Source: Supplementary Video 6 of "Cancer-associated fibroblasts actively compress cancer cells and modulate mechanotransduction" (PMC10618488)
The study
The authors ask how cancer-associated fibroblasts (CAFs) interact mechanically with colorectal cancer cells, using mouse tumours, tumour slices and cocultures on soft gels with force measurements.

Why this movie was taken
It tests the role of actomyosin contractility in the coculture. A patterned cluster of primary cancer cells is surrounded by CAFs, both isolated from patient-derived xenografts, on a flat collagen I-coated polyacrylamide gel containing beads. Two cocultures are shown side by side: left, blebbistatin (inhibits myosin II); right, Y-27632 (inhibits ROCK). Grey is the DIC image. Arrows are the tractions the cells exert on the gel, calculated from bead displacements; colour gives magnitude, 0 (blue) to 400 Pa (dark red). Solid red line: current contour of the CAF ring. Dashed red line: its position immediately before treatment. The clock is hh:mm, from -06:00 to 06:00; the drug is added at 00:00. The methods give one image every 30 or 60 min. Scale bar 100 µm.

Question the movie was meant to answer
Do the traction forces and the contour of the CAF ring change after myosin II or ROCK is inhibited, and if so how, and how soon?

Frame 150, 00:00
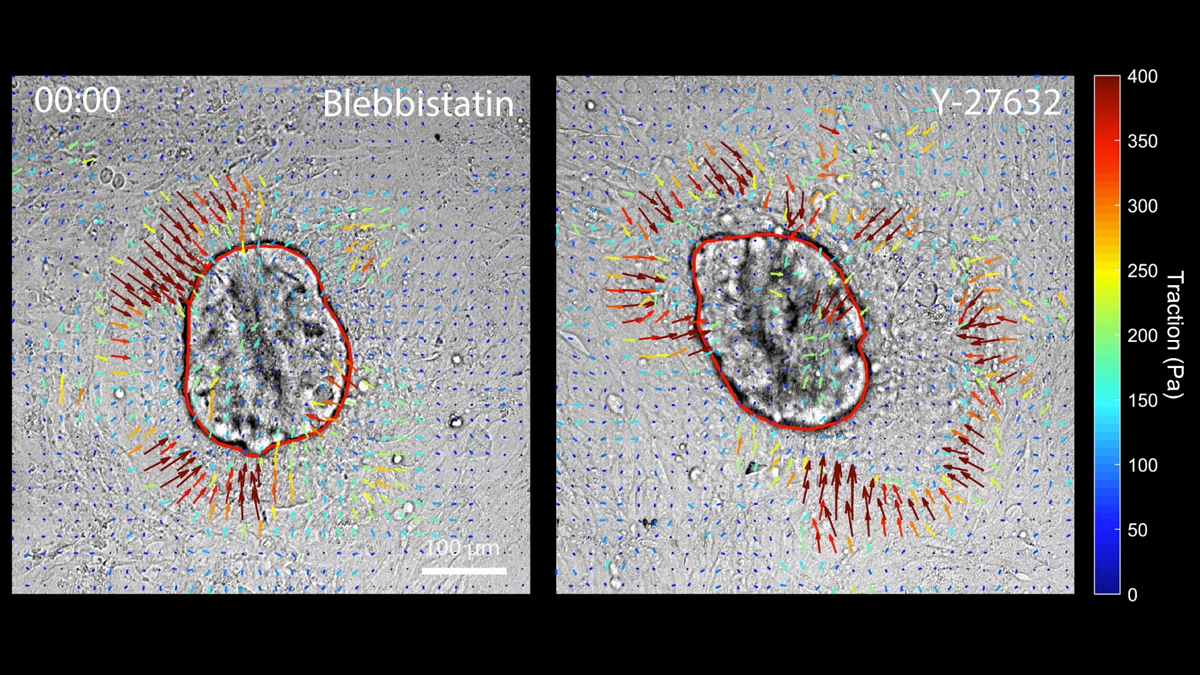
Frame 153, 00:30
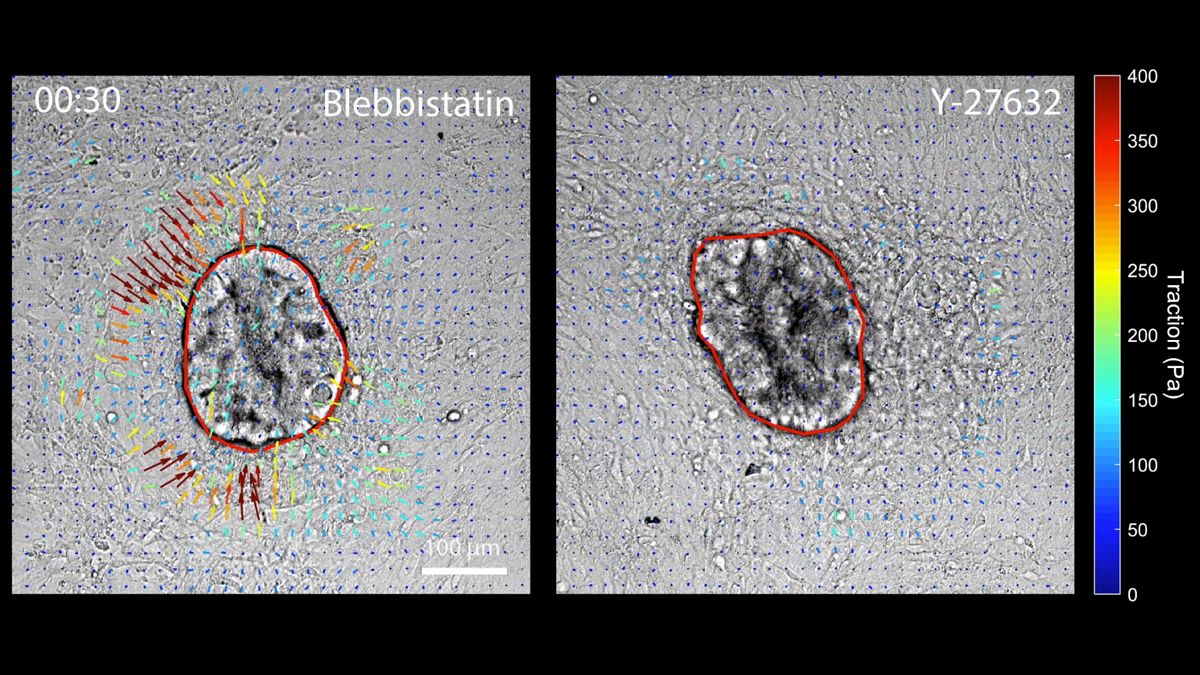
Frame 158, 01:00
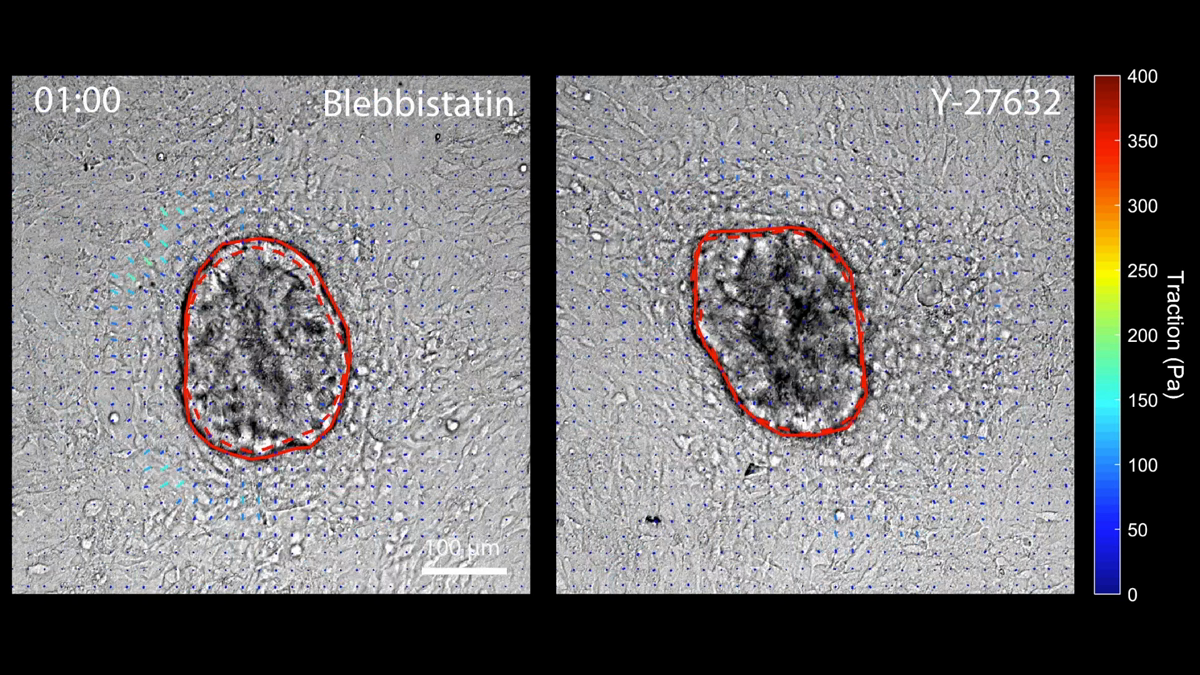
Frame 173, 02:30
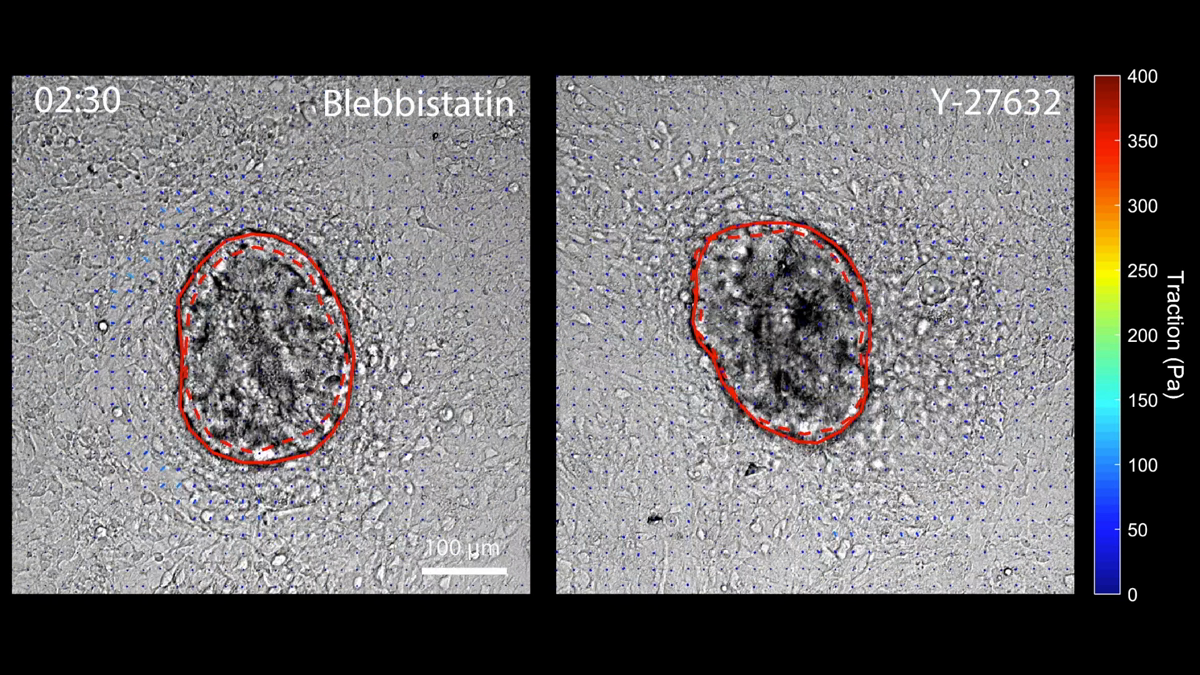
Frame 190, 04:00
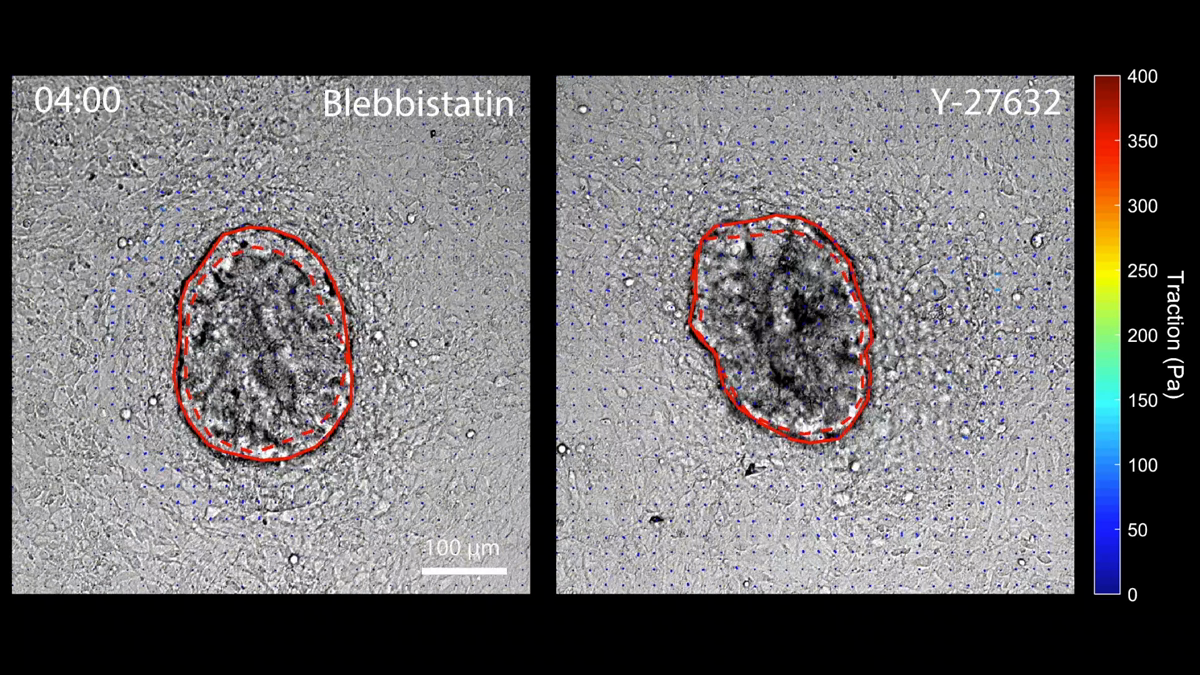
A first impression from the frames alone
Force is lost within one imaging interval, but the ring opens for hours and overshoots its earlier size. Near-400 Pa tractions vanish within one 30-minute step in each coculture, yet the contour keeps moving out to 06:00 and passes its -06:00 size. Elastic recoil of the gel alone should follow the force closely and stop near the recently compacted shape. The overshoot suggests either compression stored before the movie began or active spreading of cancer cells freed from a contractile surround. Lag and overshoot are seen; the cause is inferred, and the drugs also reach the cancer cells.

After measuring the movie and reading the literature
Fibroblast ring keeps opening after force is lost
In both cocultures filmed, drugs that switch off the pull of fibroblasts squeezing a cancer-cell cluster removed the force within one half-hour step, yet the cluster kept widening for about five hours, which the paper's own averaged graphs already show.

The tests that would settle the cause (cancer-only clusters with drug, height over time, ring cutting followed for hours) are not in this movie and were not found in the paper. The observation stands in 2 of 2 cocultures; the cause is inferred.

Here a belt of fibroblasts slides over a patch of colorectal cancer cells and squeezes it into a bud. The first reader noticed that when myosin or ROCK is blocked, force is lost almost at once but the ring opens for hours and passes its earlier size.

The movie has 25 real time points. Strong traction arrows are gone by 0:30 with Y-27632, and by 1:00 with blebbistatin, where most remain at 0:30. Ring area then reaches 1.29 and 1.31 times its 0:00 value. Averaging end points, it ends 16% and 23% above its size six hours before drug, against scatter below 2% and an inward pre-drug trend. Image correlation inside the cluster, tested on an imposed dilation, shows cancer cells moving outward in both. With blebbistatin the interior nearly matches the ring and slows with time; with Y-27632 it is about half, without clear slowing. The dashed reference line fits the 0:30 contour better than the 0:00 one, exaggerating the gap on the left.

'Overshoot' needs care. Clusters were patterned at 150 um radius and compacted for about 40 h. At 06:00 both are still well below that area, so the -06:00 size is not a rest state.

Gel recoil alone is excluded for the slow part, since the contour moves long after traction reaches its floor. I favour, at about 0.5, release of the ring followed by slow flattening of a squeezed bud. The paper reports bud flattening, and after laser cutting fibroblasts recoil within seconds while cancer cells creep and still move at 40 s. Active spreading is a serious rival: free clusters, by my reading of Fig 6a, enlarge at a similar rate, and neither contour has plateaued. The drugs reach both cell types.

It is not new. Fig 1i plots both curves for 30 clusters: traction collapses in about an hour while ring area climbs to about 1.25, still rising at 5.5 h. Supplementary Fig 6e does so for Y-27632. The text says 'fast relaxation' and, in the passages read, leaves the slow phase undiscussed; the theory note models closure, not release. What remains is a modest question: how much of the bud's deformation is recoverable.

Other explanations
1. Active spreading or growth of cancer cells no longer held by fibroblasts, about 0.3 as main cause, likely a contributor. For: number and density in Fig 6a, read by eye, imply roughly 5 to 6-fold area in 48 h, about 3.6% per h (my arithmetic), close to the late 2.5 to 3.9% per h; no plateau. Against: blebbistatin interior expansion decelerates (1 of 2), and the free-growth figure is without drugs and includes division. The test, cancer-only plus drug, was not found.

2. Fibroblast ring retracts over a fairly static cluster, about 0.15; may explain the ring excess under Y-27632. Against: interior dilation nearly equals the ring's under blebbistatin (1 of 2). Outside the ring too few usable windows to test.

3. Elastic gel recoil alone, below 0.03 for the hours-long part: tractions are at the floor while the contour moves, 2 of 2. In the Y-27632 panel area rises only 1.8% as traction vanishes and debris near the ring moves no more than about 1 px (weak evidence).

4. Tracing, drift or focus artefact, about 0.02. Against: 16 to 31% change against 1 to 2% scatter, independent interior motion, 30 clusters in Fig 1i. Focus change was not measured separately.

5. Blebbistatin delay at 0:30 as drug biology: cannot tell. Slow entry and drug addition after the 0:30 image are both possible; the dashed line matching 0:30 leans toward timing on the left but also matches 0:30 on the right, where force has already gone.

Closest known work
Nearest: PMC10618488 (source, opened). Same drugs, same cocultures, same two curves for 30 clusters with blebbistatin. Left as new: only that interior cells dilate with the ring (measured here in 2 clusters) and that the two time scales are remarked on.
PMC6498124 (opened, passages): fibroblast-made tissue in a scaffold; after decellularization the scaffold returns to its original shape at 3 and 7 days but keeps some contraction at 14 days. Same idea: removing cell force does not always remove deformation. Differs: the store is collagen, no cancer cluster, no hours-long kinetics in the passages read.
PMC12187822 (opened, passages): contractile microtissues, including colon cancer CAFs, relax force under osmotic compression; the 15-min force drop with elongation is given for 3T3 tissue. Differs: compression causes the relaxation; no cancer cluster enclosed by a ring.
PMC12442610 and PMC11908352 (search listing only, not opened): spreading of epithelial spheroids; relevant to the spreading rival.

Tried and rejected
First contour segmentation failed. The second worked but was contaminated by red arrows before drug, notably at -06:00 on the right, where it gave an end/start ratio of only 1.07; it was replaced by a polar trace giving 1.20 for the same single points. Debris tracking for gel recoil: debris near the ring barely moved, the other was partly hidden by arrows and its detected area changed, so not a strong test. Fibroblast-zone correlation outside the ring had too few usable windows. Literature searches for slow recovery of compressed aggregates and myosin-inhibited spreading gave no closer match. Not run: static-overlay bias test for the interior motion, focus measurement, measured ring area in the control movies.

